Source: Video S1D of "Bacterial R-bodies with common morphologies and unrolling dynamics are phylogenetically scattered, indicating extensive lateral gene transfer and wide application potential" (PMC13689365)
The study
The authors compare R-bodies, which are large protein ribbons rolled into a spiral inside some gram-negative bacteria, from several species. They use electron microscopy, gene comparisons and fast light microscopy of isolated R-bodies given chemical triggers.

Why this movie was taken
It is one of a set filming R-bodies of different species after a pH change. Here the R-bodies were isolated from the non-endosymbiotic bacterium Roseibium alexandrii (strain DFL-11); no living cells are being studied. The sample lay between two cover slips, was washed with water, and an equal volume of acid (1 M HCl) was added. Single panel, phase contrast, 40x oil objective, no stain or fluorescent marker; grey levels show only optical contrast. The preparation may contain other particles, and no object is labelled. Recording was at 60 or 120 frames per second (which one is not stated for this file); no clock is printed, and the playback speed relative to real time is unknown. Scale bar 5 µm.

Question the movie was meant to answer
Do isolated R-bodies of this species change shape after acid is added, and if so, how and how fast?

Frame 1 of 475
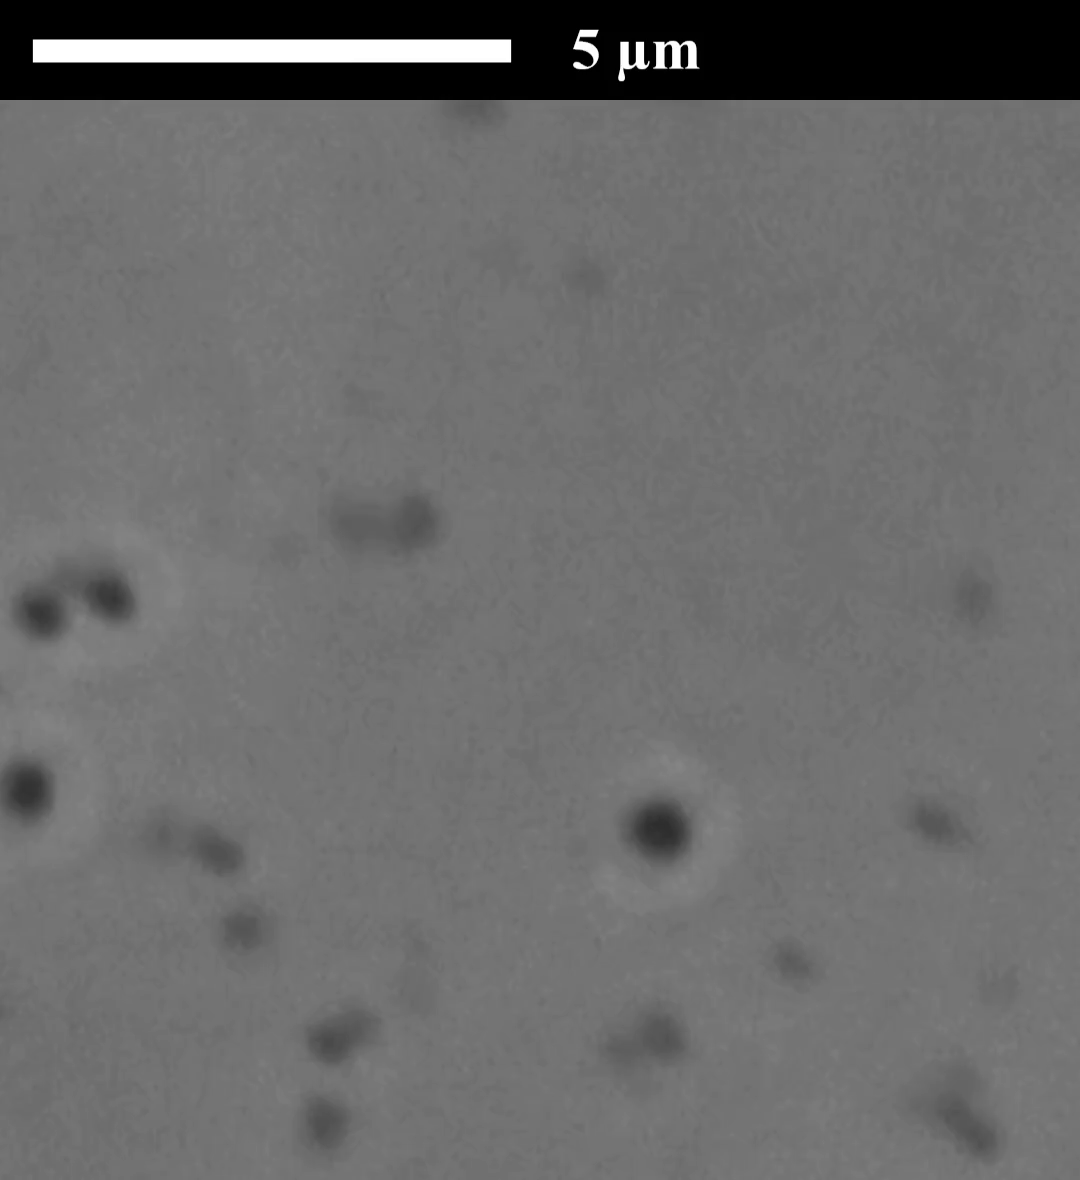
R-bodies are ribbons of small Reb proteins, wound like a spring into a hollow coil inside the bacterium that makes them. In the well-studied *Caedibacter* R-bodies, acidification, as in a *Paramecium* food vacuole, switches the protein lattice to another conformation. The coil then shoots out into a tube many micrometres long, a movement stored in the protein itself that needs no ATP and can pierce membranes. *Roseibium alexandrii* is not an endosymbiont, so whether its R-bodies answer acid in the same way, and how fast, is the open question. With the cells removed, any response must come from the ribbon or its contacts with other material.

At this moment the preparation looks compact: the sharpest particles are round, dense bodies about 0.5-0.6 µm across, and no long tube or ribbon is visible. Electron microscopy of this strain gave coils only 0.18-0.24 µm in diameter (PMC3764935), so the dense bodies are either single coils broadened by optical blur or seen partly side-on, or small clumps of coils. Some bodies sit in pairs or short rows about 1 µm long, which could be neighbouring coils, coils seen side-on or partly opened ones. The fainter bodies are probably out of focus, or they are thinner material or debris. Phase contrast reports only optical density, so none can be identified with certainty, and one frame cannot show whether acid has already reached them.

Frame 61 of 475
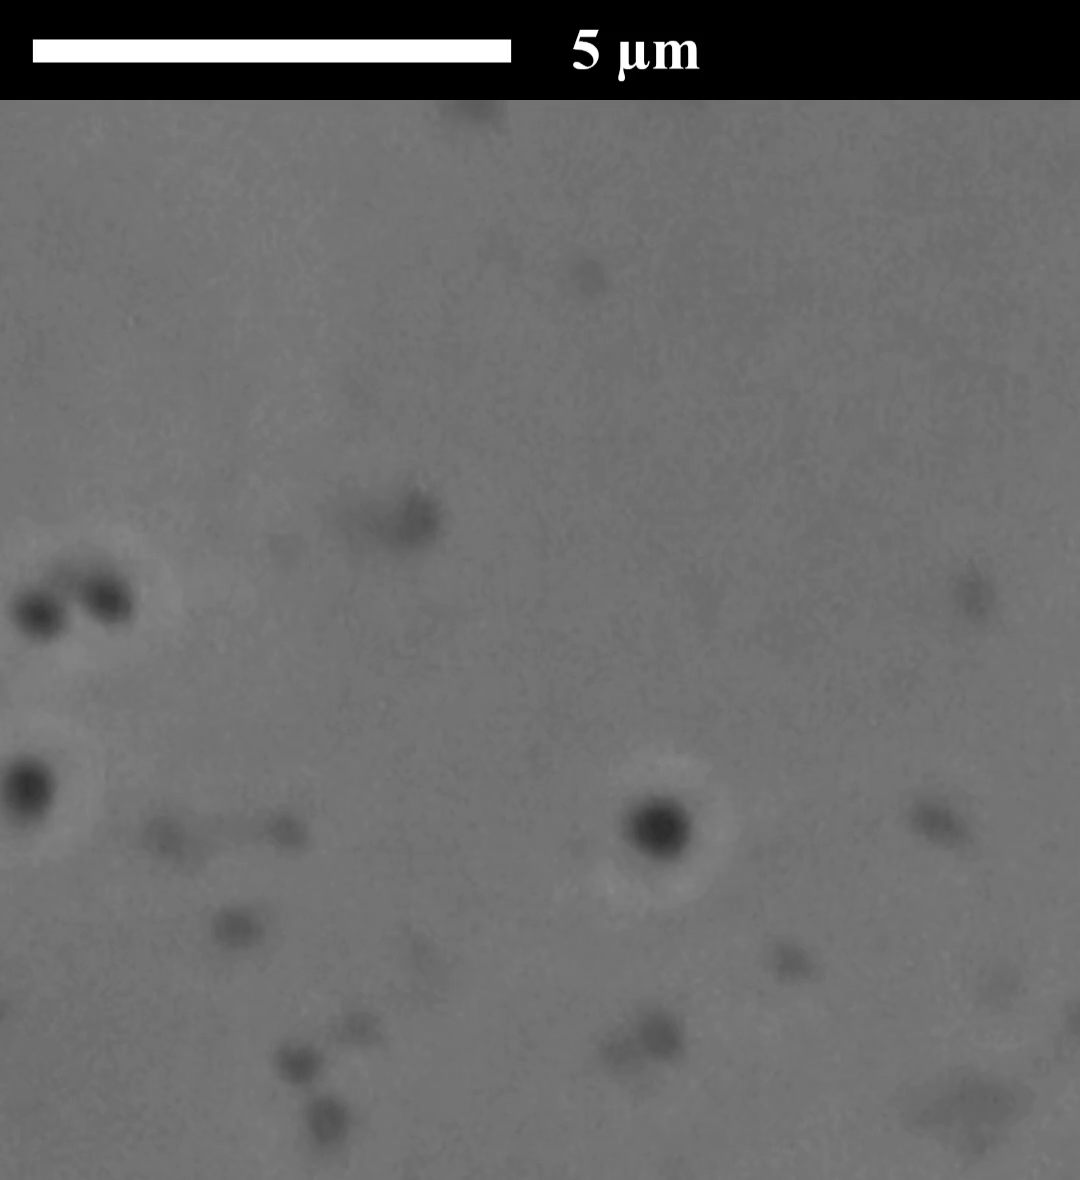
Some of the particles that could be R-bodies are now opening or coming apart, each on its own schedule and partly in abrupt steps, while the densest round bodies stay compact. One short row, beside the left-hand dense bodies, lengthens from about 1 to 1.8 µm, mostly by creep but with about 0.2 µm gained late in a single frame interval. One end stays in place as the other moves away, and the material between them thins to a faint bridge. That fits a single coil paying out ribbon, with the same protein spread over more length, but two particles drifting apart could look similar.

Nearby, a touching pair separates, mostly early. A dense two-lobed body near the lower right corner changes more suddenly: one lobe turns diffuse between two frames, the other bends into an arc, and then, again between two frames, a small dense knob appears about 1.2 µm away. A broad, faint patch is left behind, with a hint of a bridge toward the knob. A coil throwing out part of its ribbon would look like this, though an unrelated particle coming into view is possible. Neighbours hold still and the moving parts go in different directions, which argues against bulk flow. Acid reaching the coils is the likely trigger, though its arrival is not visible. The unchanged bodies may be unresponsive, not yet triggered, or not R-bodies.

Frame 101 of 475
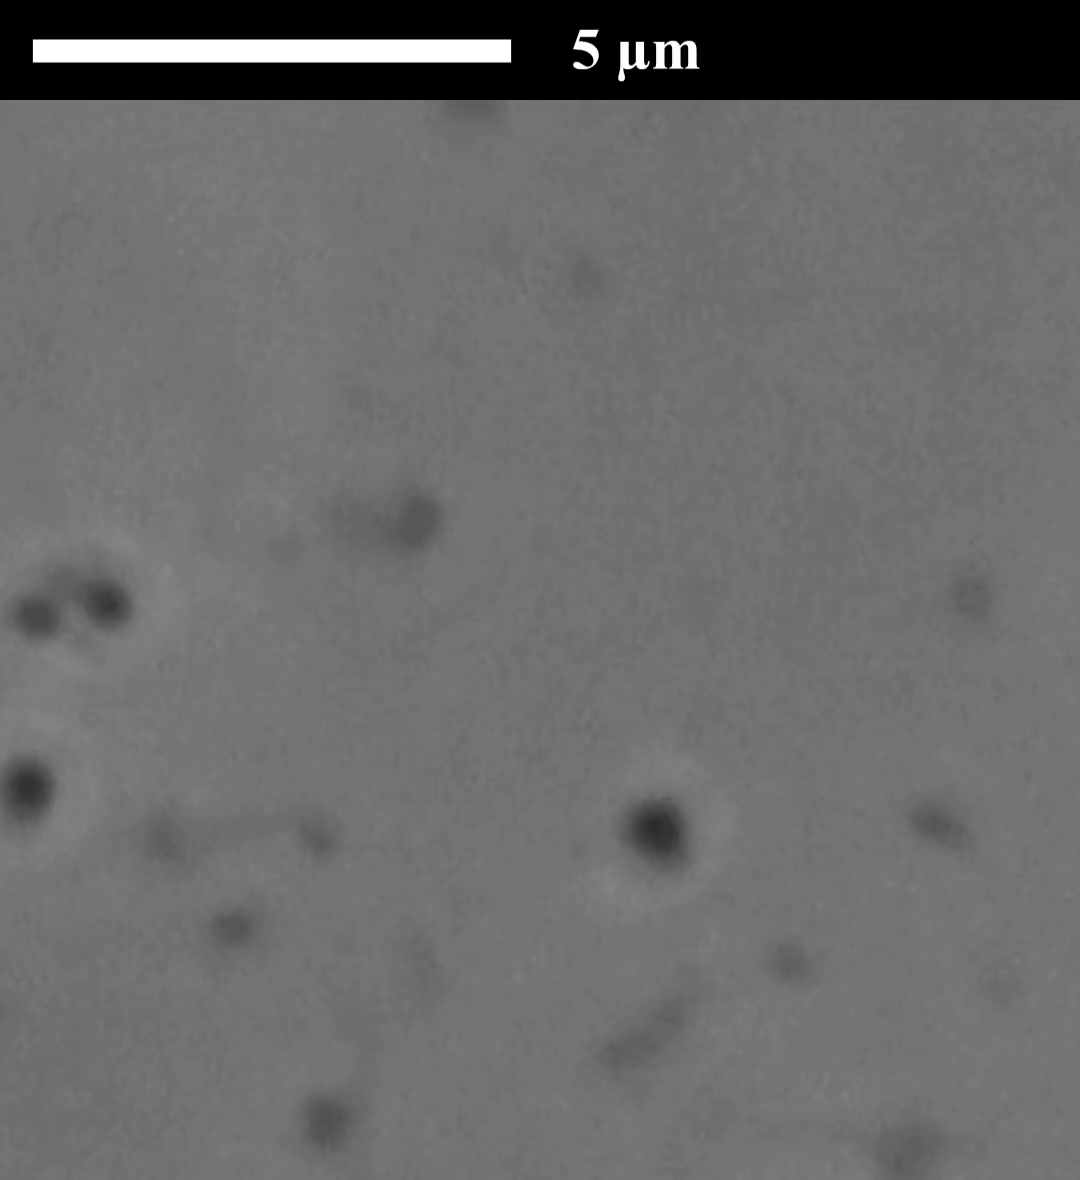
More of the probable R-bodies are now unrolling, and at very different speeds. Near the large dense body, a compact pair about 1.1 µm long becomes a rod of about 1.5 µm, mostly early on. Its dark spot evens out along the length, as expected if a coil's protein slides into an extended form rather than two particles separating. The row described earlier goes from 1.8 to about 2.1 µm, by creep plus one late step of about 0.2 µm, and keeps a thin, slightly bowed bridge between its ends, which strengthens the reading of one ribbon.

Two abrupt events occur as well. Near the lower right corner, the broad patch and the knob beyond it vanish between two frames, and at once a denser body sits about 0.7 µm away at the edge of the field; within some ten frames a faint thread about 2 µm long becomes visible beside it. This looks like one linked ribbon being flung aside as it opens, although a change of focus may help. In the lower cluster, one of two neighbouring bodies jumps toward a third, and one frame later both are gone, leaving a faint, curved thread about 1 µm long beside the remaining body. That fits a sudden extension into something almost too thin to see, so the response is not always gradual. The large dense body may also be starting to lengthen slightly.

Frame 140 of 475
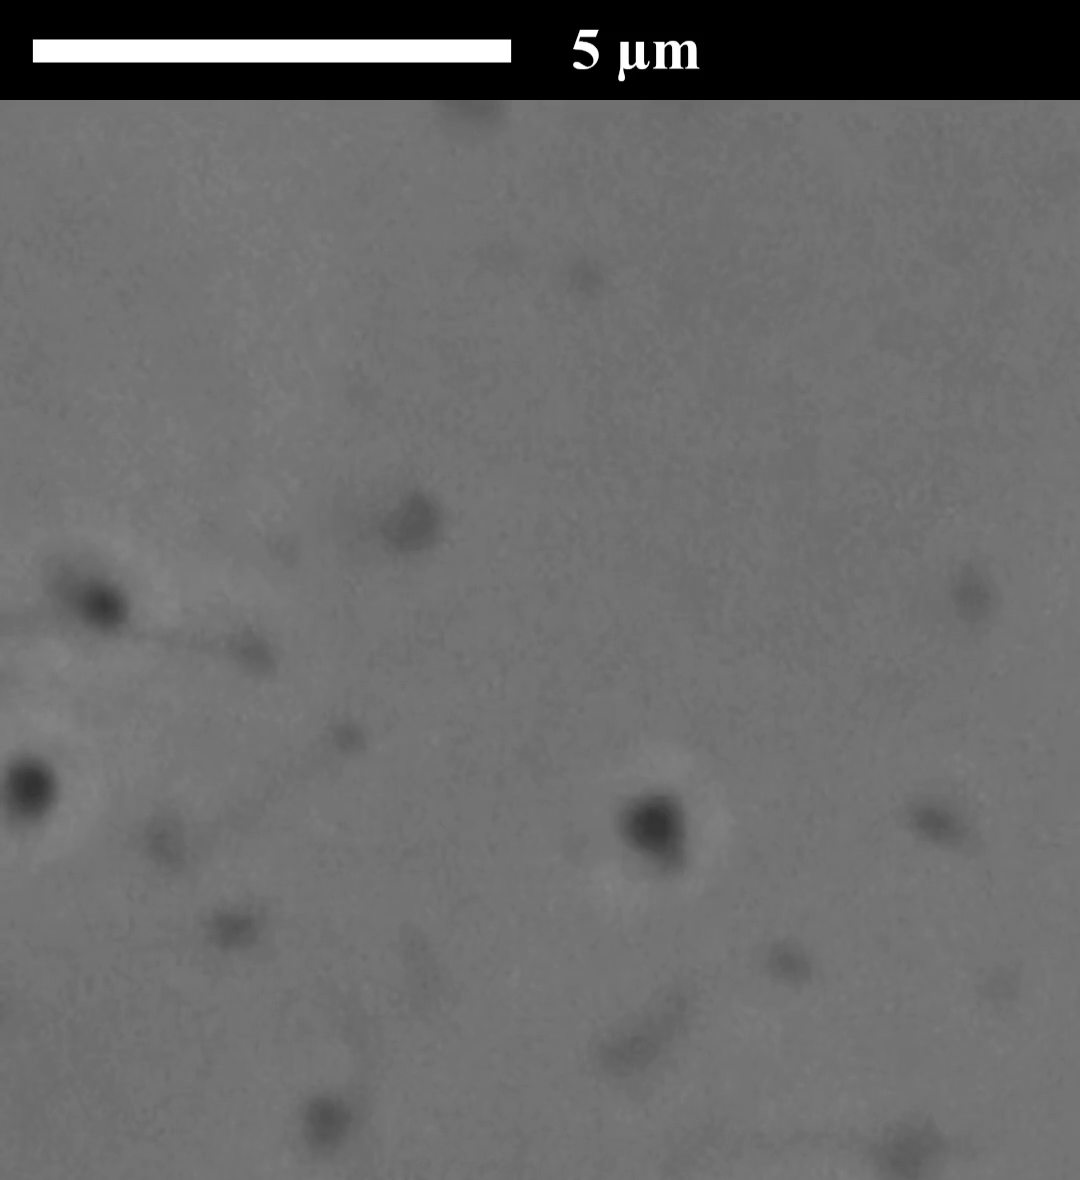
At least one probable R-body now opens abruptly, so the response is not only a slow creep. In the dense pair at the left, one body dims slightly and is then gone within a single frame interval (8-17 ms if each movie frame is one exposure). In that same interval a faint knob appears about 1.2 µm beyond its partner, and a thin thread then becomes clear, running from the edge of the field past the partner to the knob. A coil throwing its ribbon out would look like this, though movement or focus shift could contribute. The knob creeps about another 0.4 µm in roughly thirty frames and then almost stops, as if most of the stored strain had been released. About 2.9 µm of thread and knob is now visible.

The slowly unrolling row changes in the very same frame interval: its far end swings about 25° around the fixed end, then keeps advancing to roughly 2.7 µm overall. The shared timing suggests that the neighbour's snap pushed it, directly or through the liquid. The bridge follows the swing, supporting one flexible ribbon. The remaining dense bodies and the earlier rod stay nearly unchanged, so triggering is still uneven.

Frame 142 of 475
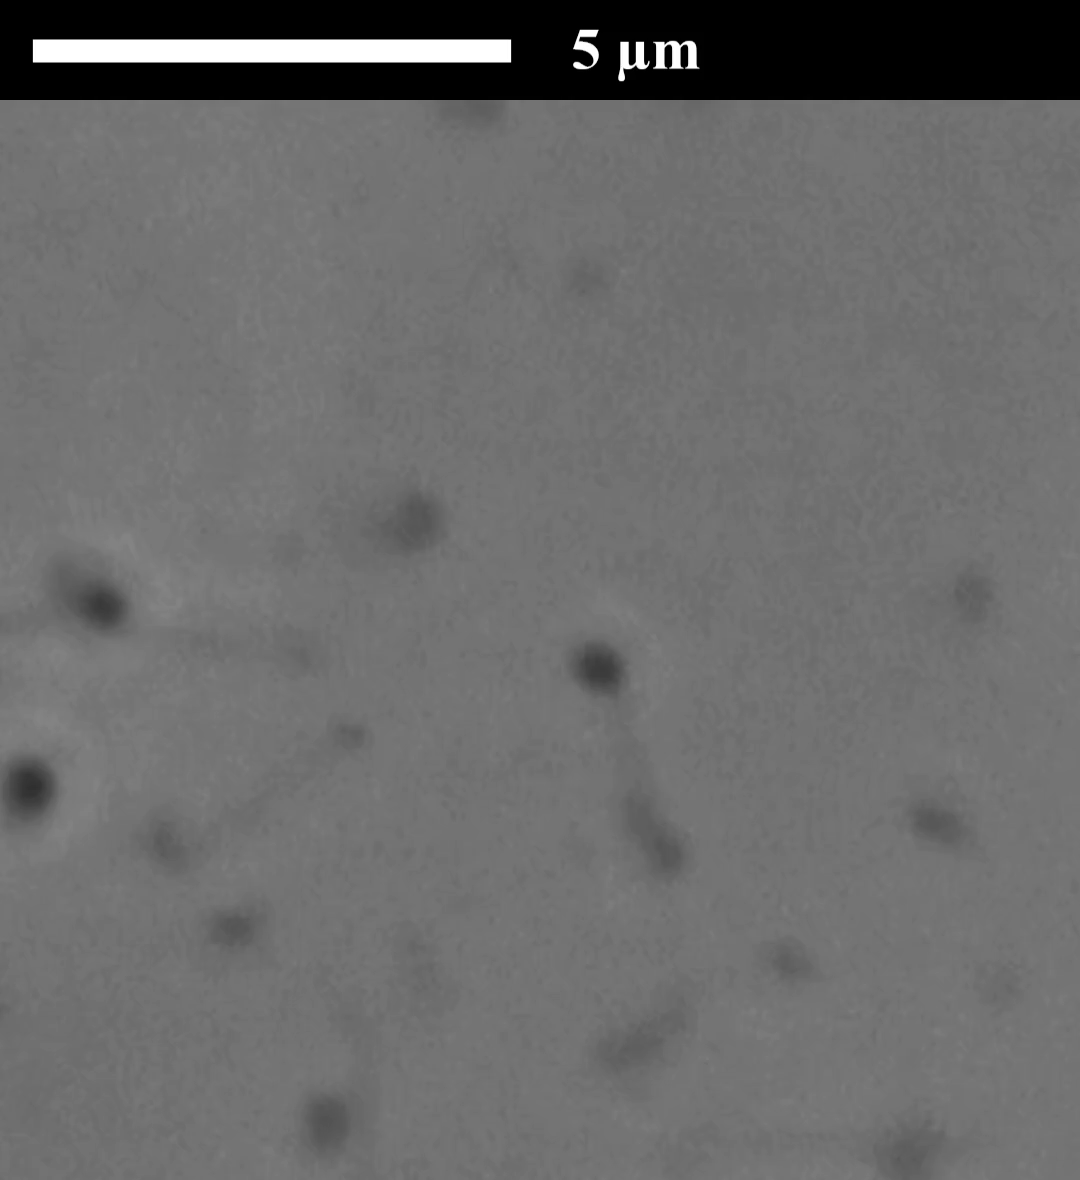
The large dense body now shoots open, the clearest sign so far that a probable R-body can release its coil almost at once. Within a single frame interval its dense part jumps about 1.7 µm, leaving a darker foot where its small bulge had been and a thin bridge between them. The whole structure is now about 2.6 µm long, and the next frame adds almost nothing. If each movie frame is one camera exposure, this took no more than 8–17 ms. The anchored foot and continuous bridge argue against a particle simply drifting. Probably the Reb lattice switched cooperatively and drove one end out; the dense head may be ribbon still coiled, or a second body pushed ahead.

The thread at the left then advances about 0.5 µm in one frame, to at least 3.3 µm visible. Its earlier creep therefore did not mark the end of its release, and extension can come in steps. The slow row and the other dense bodies hold still, so bulk flow is unlikely.

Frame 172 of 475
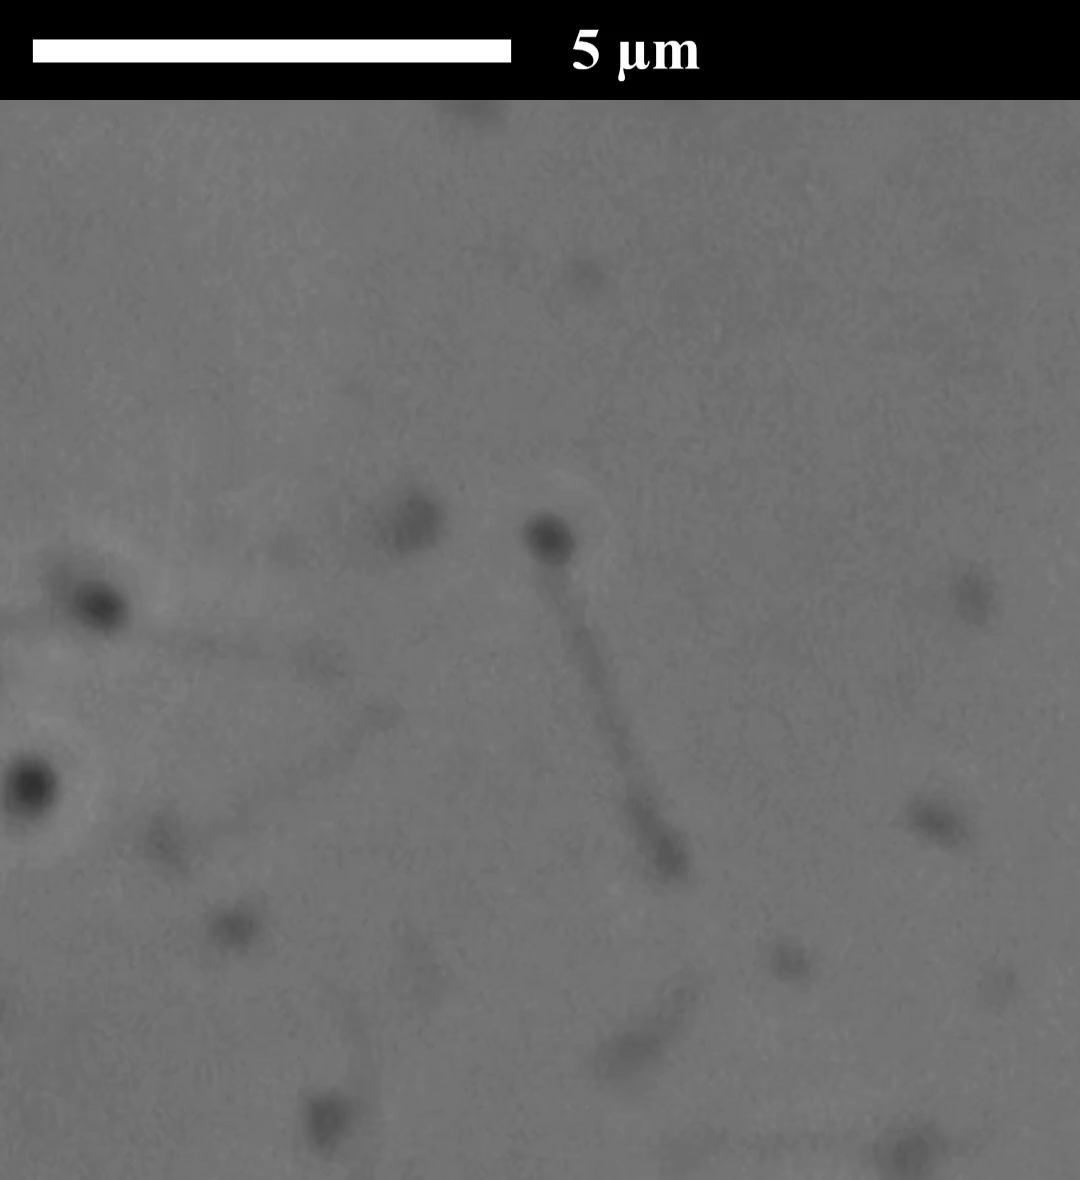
The probable R-body that shot open now releases a second burst, so its extension also comes in steps. It pauses briefly at about 2.6 µm, then its head advances roughly 1.4 µm within two frame intervals (at most 17-33 ms if each movie frame is one exposure); the frame in between shows a faint smear just ahead of the head, as if it was caught starting to move. It then holds at about 4.1 µm, with the foot still in place and one even, nearly straight tube joining the two ends. The head loses about a third of its optical density at the burst, and regains only part of it, while the foot barely changes. This favours a head still containing coiled ribbon, now partly spent, over a separate body pushed ahead; a focus shift could add to the fading. The pause may mean that part of the Reb lattice had not yet switched, or that friction or a contact held it.

The slow unroller still creeps, from about 2.7 to 3.1 µm, as its far knob fades, and the left-hand thread gains perhaps 0.2 µm. The remaining dense bodies stay compact.

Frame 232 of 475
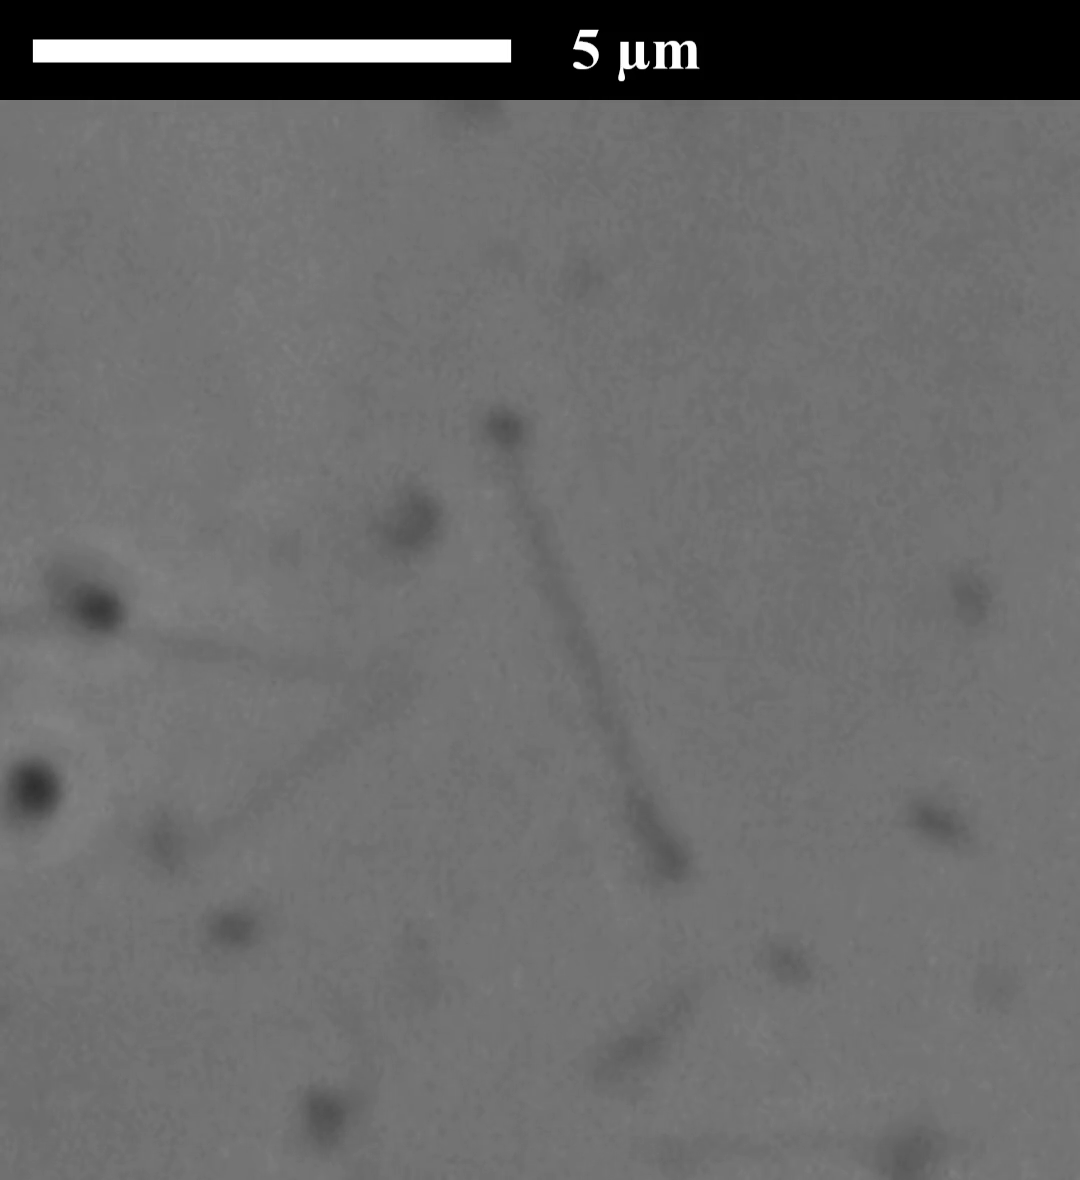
The probable R-body that shot open earlier pays out still more ribbon, again in steps, growing from about 4.1 to 5.3 µm. Its head first holds still, edges forward about 0.2 µm over a couple of frames and nearly stops. It then jumps roughly 0.8 µm within a single frame interval (8-17 ms if each movie frame is one exposure), holds for about fifteen frames, takes one more small step of about 0.1 µm and slows to a creep. The foot stays put and the tube remains continuous and nearly straight, so new length appears to be fed from the head. That head loses about a third of its density with the large jump, while the foot keeps its density. This strengthens the idea of a reserve of coiled ribbon being used up, with the Reb lattice probably switching in sections between stalls.

The left-hand thread loses its distinct knob early and now reaches about 4.3 µm from the field edge. Its tip meets or overlaps that of the slow unroller, now about 3.4 µm long; contact cannot be told from crossing at different depths. The two dense bodies at the left stay compact, so triggering remains uneven.

